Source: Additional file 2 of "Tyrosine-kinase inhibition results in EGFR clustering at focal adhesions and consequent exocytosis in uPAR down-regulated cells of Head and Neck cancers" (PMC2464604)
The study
The authors work with cultured human head and neck cancer cell lines and test how lowering the urokinase receptor uPAR, combined with gefitinib, a drug that blocks the tyrosine kinase of the EGF receptor (EGFR), affects cell growth, adhesion, migration, shape and EGFR signalling.

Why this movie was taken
It follows living cells after the drug is added. The cells are ACCS-AS, a line the authors describe as adenoid cystic carcinoma (ACCS) stably transfected with antisense uPAR to reduce uPAR. They were plated overnight in serum-free medium on non-coated dishes, washed, and given fresh serum-free medium; 3.75 µM gefitinib was added and filming started. Single-panel, grey phase-contrast view at 37°C on an inverted microscope; no fluorescent marker. Images are 2 min apart according to the caption; the file repeats some frames, so file frames do not each equal 2 min. No clock or scale bar is visible in the frames supplied.

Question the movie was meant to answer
Does the appearance of these cells change after gefitinib is added, and if so how and how soon?

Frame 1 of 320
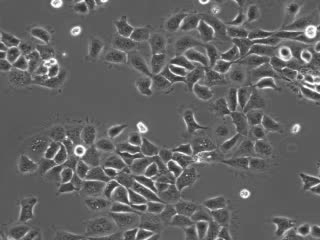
These carcinoma cells have attached, spread and joined into epithelial islands, the baseline against which any drug response must be judged. Most are polygonal and fit closely against their neighbours. Cells at the island margins push thin, flat lamellae onto bare plastic, and a solitary cell in the central gap has a tapered process, so adhesion and protrusion still work despite antisense uPAR and the lack of serum. Phase halos are brightest along some cell borders, where thicker cells meet. A few rounded, refractile cells could be mitotic, poorly attached or dying; one frame cannot tell which.

Such a shape depends on integrins anchoring actin to matrix, cell-cell junctions, and Rac- and Rho-controlled balance between protrusion and contraction. From other work, uPAR, a GPI-anchored receptor, binds urokinase and vitronectin and cooperates with integrins and EGFR. EGFR signals through ERK, PI3K and Src-family pathways toward growth and motility. Without serum, its activity probably relies on ligands the cells make themselves.

Gefitinib competes with ATP in the EGFR kinase domain, so the experiment removes a second input from cells already low in uPAR. The question is whether spreading and contacts hold, or whether cells retract, round up or detach, and how soon. This frame shows no obvious widespread collapse.

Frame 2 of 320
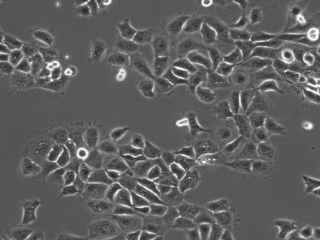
The attached carcinoma cells keep their shape and contacts over this first step, nominally about 2 min. Islands stay closed, marginal lamellae remain spread, and the solitary cell in the gap keeps its tapered process, so adhesion and actomyosin tension show no early failure. Gefitinib may already be entering cells and blocking EGFR kinase, but phase contrast cannot report that, and changes in adhesion and cytoskeleton would probably lag behind.

The earlier question about the refractile cells is partly answered. Several have changed place within one step: one now lies beside the solitary cell, others sit in open gaps, and one has left its former spot. Crawling could not plausibly carry them so far, so they are loose cells or remnants drifting in the medium, probably left from plating rather than shed in response to the drug. Round cells that hold their place within the islands remain candidates for mitosis or dying cells. Sharper focus probably explains the clearer nuclei and granules.

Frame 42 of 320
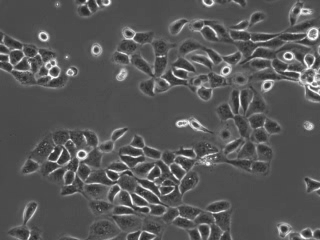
The carcinoma cells are losing their hold on bare plastic while keeping hold of each other, and the response begins within minutes. Island margins draw in their thin, ruffled lamellae and become smooth and compact. Single cells go further: the one above the upper-left island is a teardrop on a retraction tail by about 8 min and round by about 14 min, and a flat cell beside the upper-central island rounds by about 10 min. The solitary gap cell holds out to about 14 min, then collapses to a spindle. The interval spans about 16 min.

Such speed suggests direct control of actin and adhesion rather than new gene expression. Protrusion probably fails first: less EGFR signalling through PI3K and Rac would leave Rho-driven myosin contraction unopposed, and low uPAR may weaken integrin anchorage. Interior cells stay polygonal, probably braced by cell-cell junctions. Retraction tails and near-simultaneous rounding argue against mitosis as the main cause, and rounding is not yet death. The cells had already spent a night without serum, so the wash, fresh medium and drug vehicle are the nearer alternatives, and no control is shown here.

The loose bodies that drifted in earlier now stay put, so they have probably settled and stuck weakly.

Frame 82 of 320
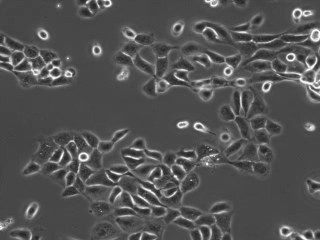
The carcinoma cells keep contracting, now more slowly and one cell at a time, while the islands stay joined. Cells with few neighbours give way. An elongated cell at the tip of the upper island pulls free and becomes a compact oval, the lower-left cell loses its link to its neighbour, and the solitary gap cell shortens to a teardrop. Its body moves toward its tail tip, which stays put, so myosin tension is probably hauling it toward its last firm adhesion.

Two very thin cells lying among neighbours also draw up into bright domes, which qualifies the earlier idea that contacts protect: spread area and adhesion may matter too. These two could instead be entering mitosis. Several cells that were already round stay round without dividing, favouring failed spreading over mitosis. They neither bleb nor fragment obviously, so death is not shown.

Most interior cells remain polygonal, and a few margin cells on the left islands still look flat with ruffled edges, so protrusion is not abolished everywhere.

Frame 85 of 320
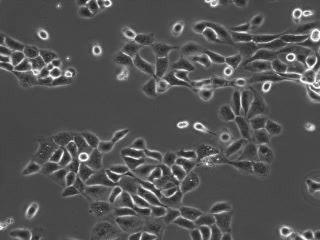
The carcinoma cells have had no time to change, because the file is still showing the same exposure. The gap cell's teardrop body and tail, the domed cells among their neighbours, and every island margin and contact are therefore identical. This stillness says nothing about whether myosin tension and adhesion have reached balance, whether the response has reached a plateau, or whether the two newly domed cells are in mitosis.

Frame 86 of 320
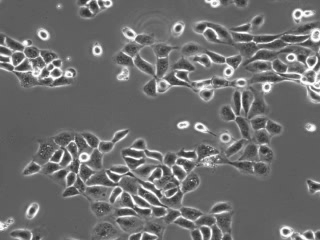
The attached carcinoma cells again hold their shapes and contacts over this step, nominally about 2 min. The gap cell stays a teardrop on its anchored tail, the upper-left island keeps its smooth lower margin, and the domed cells neither divide nor bleb, so the slow balance between contraction and remaining adhesion continues.

What changes is the loosely held population. A small refractile body, possibly a rounded cell or a remnant, now sits against the top edge of the upper-left island, where there was none before. No cell there visibly rounded or left a vacancy, so it probably drifted in and settled rather than being extruded. An oval refractile cell beside the upper-right island now looks rounder and more compact, having probably tipped on a weak attachment, although quick final rounding is possible. Neither event shows new drug-driven detachment. The brighter background comes from illumination, so clearer borders do not mean stronger junctions.

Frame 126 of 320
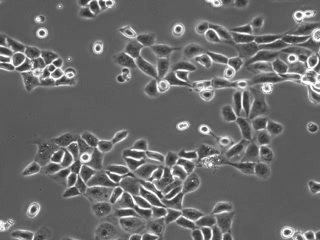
A few rounded cells and loose bodies now look damaged, while the joined epithelium lives on and contracts only slightly over about 16 min. The round cell at the lower edge of the upper-right island develops small blebs within the first few minutes and keeps them, probably because actomyosin pressure lifts membrane off its cortex. Two isolated refractile bodies swell into smooth, dark blisters within roughly 10 min. In another movie of these cells under gefitinib, attached cells grow similar blisters within minutes, so swelling could belong to the response rather than only to debris. Secondary necrosis of already damaged cells is equally possible, and phase contrast cannot tell a surface blister from a vacuole. Apoptosis of the blebbed cell is plausible but unproven.

Spreading falls a little, cell by cell. Two flat cells along the lower-left margin become somewhat rounder, and the gap cell's body becomes more compact on its thin tail, which now reaches the domed neighbour and may tether the two. On the upper-left island, the lower edge cell narrows but keeps a pointed corner. Most contacts hold.

The body on that island's upper edge moves in one step to rest above an isolated round cell, which confirms that it was loose. It already carries a dark bulge. A late focus change alters the halos of round cells, so their greater transparency is not respreading.

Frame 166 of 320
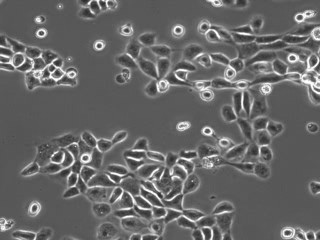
The epithelium changes little over about 16 min, so contraction is nearly paused, and the cells losing ground are again mostly at free edges. The angular end cell of the upper-central island parts from its neighbour early and becomes compact, though a small corner remains. The end cell of a strand in the upper-right island rounds, and a flat cell in the lower fringe of the lower-left island begins to dome. The gap cell's body creeps further along its shortening tail toward the domed neighbour, as expected if myosin keeps pulling on a tether while no new front adhesion forms.

Some hold on the plastic persists. The pointed corner on the upper-left island stays out, and the lower-left island's flat margin cell remains spread with a faintly ruffled edge. These could be lingering adhesions rather than active protrusion, since neither advances.

Contacts still hold most cells together, and I see no sustained respreading. The blebbed cell stays blebbed and the blistered bodies persist, without an obvious wave of new death. Suppressed protrusion with surviving junctions remains the best reading, though the medium change could contribute.

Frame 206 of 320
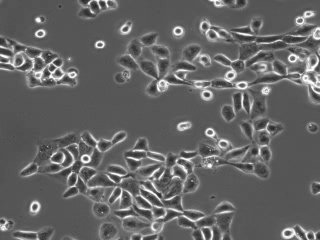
The carcinoma cells are now losing some contacts with each other as well as spread area, so slow contraction is beginning to open the epithelium. Over about 16 min, the elongated cell bridging the upper-right and lower islands draws down from the cells above it, leaving a gap that widens gradually. In the upper-right island, a tapered cell pulls away from its rounded left neighbour and shortens toward the side where it is still joined. These cells probably transmit myosin tension through narrow junctions, and the weaker attachment gives way; direct loss of cadherin adhesion is also possible but cannot be seen here.

This qualifies my reading that junctions survive: broad contacts in the compact islands persist, while slender links fail. Hold on the plastic also weakens. The pointed corner on the upper-left island draws in, a cell in the lower fringe of the lower-left island finishes rounding, and the gap cell's body creeps further along its shortening tail. The flat margin of the lower-left island stays spread, so cells still differ in response. I see no clear new death; sharper final focus accounts for much of the apparent compaction of already round cells.

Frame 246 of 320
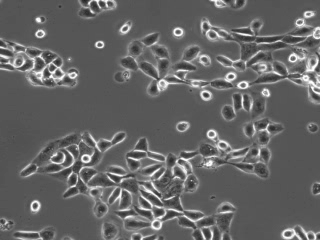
The holdouts are now contracting too, so the differences between cells look partly like delay rather than resistance. The flat margin of the lower-left island, which I had read as a cell that responds differently, stays spread for much of this interval of about 16 min. It then withdraws over the last few minutes into a taut, nearly straight edge. Its adhesions to the plastic probably failed one after another as myosin tension exceeded their hold, while the neighbours at its two ends still anchored it.

The bridging cell that had lost its upper contacts slowly draws in its lower tip and becomes a compact oval beside the neighbours that still hold it. On the lower fringe of the lower-left island, one cell draws up into a small body while the cell below it elongates toward it, probably under shared tension.

The loose, two-lobed body in the central gap does something different: it loses its bright halo and fills out into a pale vesicle holding a clump of granules. That is swelling, like the earlier dark blisters, and suggests a failing membrane or a large vacuole rather than contraction.

The blebbed cell becomes irregular and slightly narrower, which fits death, possibly apoptosis, without proving it. Most epithelial cells remain joined and intact, so contraction still dominates over killing.

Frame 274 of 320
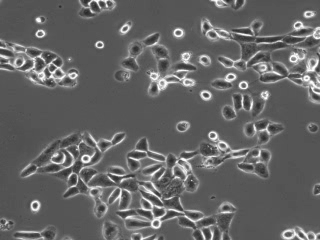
Collapse now reaches cells that were attached and well spread in the epithelium, not just loose or already rounded ones. In the upper-central island, a flat oval cell rounds within a single 2 min step and over the next few minutes becomes a small, blebbed, refractile body. Later an elongated cell in the same ring turns ragged along one edge, then collapses within one step too. A round cell in the upper-right island begins to bleb near the end. The whole interval is only about 10 min.

Such sudden collapse, with no division, suggests adhesions giving way together under myosin tension, after which cortical pressure drives blebs. Apoptosis is a plausible cause, with caspases activating ROCK and adhesions being cut, and lost EGFR survival signalling could trigger it. Phase contrast shows no caspase activity, however, and other stressed cells can recover from marked blebbing (PMC10329692), so death is probable rather than shown.

Slender links also fail. The strand below this island breaks, its cells drawing back to either side of a stranded oval cell. Near the end, a stretched cell in the lower island loses its leftward link and compacts against its right-hand neighbours. Most epithelial cells remain intact, so contraction still dominates, but my view that damaged cells were mainly already loose no longer suffices.

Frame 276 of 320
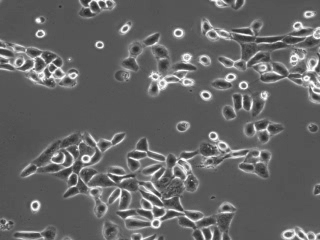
One more slender link between groups of carcinoma cells gives way, while broad contacts hold. The lowest cell of the small four-cell cluster at right had a thin extension reaching the island below. Within a single step, nominally 2 min, that bridge is lost, the cell's lower end rounds, and the island's upper margin flattens. Recoil on both sides suggests the bridge was under myosin tension, though whether a junction or an adhesion to the plastic failed cannot be seen. The cluster's internal borders remain closed, so a narrow link again fails before a wide one.

Several blebbed bodies, including the one on the flat cell just above this cluster, change their lobes over the same step. Such remodelling suggests that some still have an active, contracting cortex, which fits ongoing blebbing better than inert debris, although tipping could contribute. Nearby, a rounded cell keeps fine threads running to its neighbours, probably retraction fibres that still tether it. I see no new cell collapse.

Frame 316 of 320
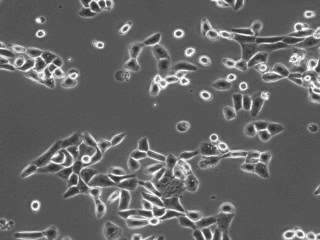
The carcinoma cells keep contracting over about 16 min while probable death advances one cell at a time. The blebbing round cell in the upper-right island breaks up into a cluster of small lobes, consistent with apoptotic fragmentation, though caspase activity remains unseen. An elongated cell on the lower fringe of the lower-left island draws up gradually, over about 10 min, into a thin, refractile spindle, which shows retraction but not death. The isolated round cell near the upper-left island gains a lateral lobe, probably a bleb, about midway. Near the end, a cell inside the upper-right island parts from its left neighbour and becomes more compact.

Contraction also opens a contact I had expected to hold: the lowest edge cell of the compact upper-left island separates from its left neighbour within the first few minutes, so myosin tension can part these cells too.

Not every change is loss. Beside the right-hand strand, a ragged cell domes briefly, then flattens within about 4 min into a granular oval with a smoother edge, without visible division. Limited respreading is possible, but swelling of a damaged cell could look similar. Most cells remain joined and intact.

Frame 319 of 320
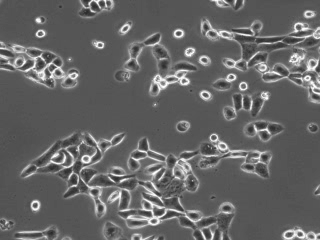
The carcinoma cells show nothing new here, because the movie ends on repeats of the same exposure. Whether contraction has reached a plateau cannot be judged from it.

The cells' appearance does change after gefitinib, beginning within about 4 to 8 min and continuing over roughly 2 h. Margins lose their lamellae and poorly supported cells round within the first half hour; contraction then nearly pauses; after about 70 min slender links part, spread cells collapse and a minority of cells bleb and may die. Most remain joined and intact. Loss of EGFR-driven protrusion and survival signals, on top of low uPAR, would explain this. Without an untreated control, the movie cannot separate the drug from the wash, fresh medium, drug vehicle or long serum deprivation.

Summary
Cell shape here depends on protrusion and integrin adhesion resisting myosin contraction, while junctions share tension between neighbours. Each image is held for five file frames, so at the stated 2 min per image the movie covers about 128 min. In frame 1 the carcinoma cells form flat islands with spread lamellae. Single cells narrow by frame 19 (about 8 min), and by frame 42 (18 min) margins have retracted and poorly supported cells are rounding. By frame 82 (34 min) the gap cell is a teardrop on its tail. The cell-covered part of the field shrinks by roughly a tenth or less by then, and barely changes until frame 194 (78 min). It then shrinks by a further tenth or so by frame 314 (126 min), only a small part of which is a focus change near frame 201. Slender cell-cell links part between frames 166 and 206 (68 to 84 min). The lower-left island's flat margin becomes a taut edge by frame 246 (100 min). One rounded cell blebs from frame 91 (38 min), and loose bodies swell into dark blisters. By frame 274 (110 min) two spread cells have collapsed, each within one 2 min step, and blebbed. At the end most cells remain intact, in smaller, more open groups. Lost EGFR-driven protrusion and survival signalling, on top of low uPAR, is the probable explanation.

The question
Yes, the cells' appearance changes after gefitinib is added. They lose lamellae, retract, round up and later separate, and a minority bleb and may die. Frames 1 and 2 show no collapse; change begins by about 4 to 8 min and is plain by frame 42 (18 min). Frames 206, 274 and 316 show broken links and probable deaths, up to about 128 min.

The movie answers whether, how and how soon, provided the images really are 2 min apart. It cannot show that gefitinib is the cause, since there is no untreated or uPAR-normal control, or that EGFR was inhibited. The cells were already serum-starved overnight, so the wash, fresh medium or drug vehicle are likelier rivals for the fast onset than serum loss. The identity of the line is also uncertain: a later DNA study found ACCS genetically matched T24 bladder cancer cells (PMC2698276), though it did not test this stock.

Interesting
1. Contraction comes in two phases: rapid loss of spreading in the first half hour, a near-pause, then link failure and collapse after about 70 min. Adhesion loss may come first and junction or survival failure later. I am fairly confident of the pattern, not the mechanism. ERK and Akt reporters with vehicle and washout controls would test it.

2. Narrow links usually part before broad contacts, often with recoil. Junction area may set how much tension a contact bears. Laser cutting, ROCK or myosin inhibition, and E-cadherin and vinculin imaging would test it.

3. Smooth dark blisters grow here on loose bodies, and within one step on attached cells in another gefitinib movie of the same line. They could be detached membrane, vacuoles or secondary necrosis. A membrane dye, a fluid-uptake marker and propidium iodide would distinguish these.

4. Rounded cells within the lower-left island become bordered by crescent-shaped neighbours, clearest in frames 166 to 319. Entosis, in which one cell enters another, is possible: in other epithelial cancer cells it follows matrix detachment and Rho/ROCK contraction (PMC12524069). Confidence is low, since a bordered pair is already there at the start and overlapping cells look similar. Confocal imaging with two-colour membranes would decide.

5. The gap cell's body moves along its tail from frame 82 onward until it lies beside the domed neighbour that the tail reaches. Passive hauling on a tether is probable, but slow migration is possible. Paxillin and actin imaging, and cutting the tail, would distinguish them.

